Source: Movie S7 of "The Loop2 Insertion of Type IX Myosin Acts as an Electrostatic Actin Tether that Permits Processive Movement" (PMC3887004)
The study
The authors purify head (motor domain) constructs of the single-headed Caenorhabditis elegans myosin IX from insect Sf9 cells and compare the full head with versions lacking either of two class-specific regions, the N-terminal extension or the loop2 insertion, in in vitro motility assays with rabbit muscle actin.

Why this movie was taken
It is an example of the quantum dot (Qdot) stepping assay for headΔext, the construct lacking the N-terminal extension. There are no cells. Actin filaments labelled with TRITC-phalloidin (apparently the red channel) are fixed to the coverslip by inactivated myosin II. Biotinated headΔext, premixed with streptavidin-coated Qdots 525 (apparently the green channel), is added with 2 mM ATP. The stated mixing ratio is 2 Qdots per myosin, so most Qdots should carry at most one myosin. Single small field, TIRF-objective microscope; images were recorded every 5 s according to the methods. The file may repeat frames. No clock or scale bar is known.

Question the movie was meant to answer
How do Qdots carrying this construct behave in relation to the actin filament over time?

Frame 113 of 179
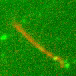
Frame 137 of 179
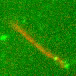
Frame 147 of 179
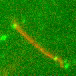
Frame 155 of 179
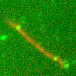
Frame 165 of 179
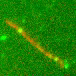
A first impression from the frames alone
A moving cargo stalls abruptly at the start of a bend and holds for about 90 s. Seen: after an advance of about 7% the Qdot stops within one interval, with actin still visible beyond it, and does not detach before the movie ends. Inference: an anchoring myosin II could block it, bent actin could be a poor path, a head could enter a long-lived bound state, or the Qdot could touch glass. A stall that neither releases nor diffuses is not a simple end to a processive run.

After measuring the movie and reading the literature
A walking myosin stops just before a kink
In one of the three bright quantum dots seen in two movies, the dot carried along actin by a single-headed worm myosin stopped abruptly just before a kink that had appeared in the filament about 30 seconds earlier, and stayed bound for at least 90 seconds with one small forward slip; the cause is untested.

The cause of this stop cannot be tested from the files: there is one event, and no movie varies anchors or kinks. What follows separates what is seen from what is guessed.

Seen. A myosin walking along actin is expected to end its run by letting go. One of the two bright quantum dots landing on this filament (one of three counting movie S6) does not. After removal of repeated frames and stage drift it moves about 48 pixels at 4 pixels per 5 s image, takes full-length last steps and stops within one interval. For about 70 s it is as still as dots stuck to glass. It then slips about 1.2 pixels forward and holds until the movie ends, at least 90 s in all, with about 13 pixels of actin ahead. The first reader's observation holds, apart from the slip.

The bend is recent. The filament was straight until frame 87 and kinked from frame 90, 30 s before the dot arrived. The point where the displaced tail begins, measured without the dot, lies 0.75-3.5 pixels behind the stop. A faint spot probably crossed the site before the kink, but the evidence is modest: score 46 against a permutation maximum of 41.

Against my own reading. The actin is straight where the dot stands; the sharp turn is 4-6 pixels ahead. A kink acting directly as a bad path is therefore unlikely (0.08). Stopping so near the fulcrum has a 9-12% chance. The dot stopped past the fulcrum. Anchors could not be located. No dot was seen to pass after the kink, but hardly any tried.

Untested. A contact between filament and surface near the fulcrum is my first choice (0.38). A head in a long-lived bound state is close behind (0.27): published speed and run length imply about 41 s on actin, so 90 s is not remarkable. A dot touching the glass (0.22) is weakened by the slip along the actin. In S6 the only dot disappears without stopping.

The paper's Fig. 6, Table 1 and Methods give speeds and run lengths and do not mention stops in what I read. The nearest result I opened is myosin Va cargo at actin crossings, where 5% stay or detach; single kinesins at lattice defects mostly detach. What is left as new is a single example with a class IX construct. It is mainly a caution that some runs may end in arrest. Scoring many stops against kinks and anchors, with a non-myosin anchor, would decide it.

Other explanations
1) Long-lived or inactive actin-bound head, kink coincidental: about 0.27. For: the paper calls loop2 an actin tether and saw binding without movement for headΔins; published speed and run length imply ~41 s bound, so a further 90 s has chance exp(-90/41)=0.11. Against: nearness to the fulcrum, at 9-12% chance only weak.
2) Qdot or a second head stuck to glass or NEM-HMM: about 0.22. For: as still as stuck Qdots; about 9% of Qdots may carry more than one head. Against: the 1.2 px slip along actin.
3) Bent actin itself is a poor path: about 0.08, lowered. For: kink preceded the stop. Against: actin at the stop is straight and the sharp turn is 4-6 px ahead, far beyond the size of a Qdot; the same Qdot walked through local turns of up to about 15 deg, a noisy measure.
4) End of filament: about 0.02; 13 px remain.
5) Artefact (drift, repeats, replacement by another Qdot): about 0.03; controlled in checks, though 5 s sampling cannot exclude replacement.
The slip was not shown to come from a collision: a second spot lay about 5 px behind at frames 162-165.

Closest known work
Nearest opened: PMC5461480 (passages), myosin Va liposomes at actin intersections: 5% stay at the intersection or detach. Same: a local feature of the track can end cargo movement. Differs: crossing filament, about 10 motors, two-headed myosin. What is left as new: one example with a class IX single-head construct, at a non-crossing site near a recent kink, still bound after 90 s.
PMC3887004 (opened; source): same assay, stops not described.
PMC5347089 (passages): single kinesins at engineered microtubule defects detach early and do not pause preferentially there; pausing attributed to several motors.
PMC6726715 (passages): Qdot-myosin 5B on NEM-myosin-held actin; immobile Qdots on actin used for precision.
PMC3777900 (passages): side steps of myosin 5a/10 as a way round road blocks.
PMC9929473: no match for pause or stall.
PMC6139881 (abstract only): kinesin-1 crowding and pausing.
The earlier myosin IX Qdot paper (ref. 12) was not found by search and not read.

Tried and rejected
- Kink as direct barrier: actin is straight at the stop, turn 4-6 px ahead; lowered.
- Pre-existing anchor from low lateral motion: at the fit floor, not informative.
- Any Qdot passing beyond the stop after the kink: none found in frames 115-176 (scores at most 9, forward and reverse alike), but only a faint spot at frames 162-165 came near, so this is not evidence of a block.
- Earlier windows (frames 33-61) also score high (32-35) but with reverse scores of 20-37, from spots that do not travel cleanly; not counted as crossings.
- Tail shift of 0.75 px at the slip: next to the Qdot, red bleed-through possible; filament end 12.97±0.47 before, 13.21±0.44 after. Lateral shift rms 0.197 vs null maximum 0.182 px: noise limit.
- Third Qdot walking up behind: forward 27.6 vs reverse 14.9, mostly two images; suggestive only.
- Last literature search refused, limit reached.

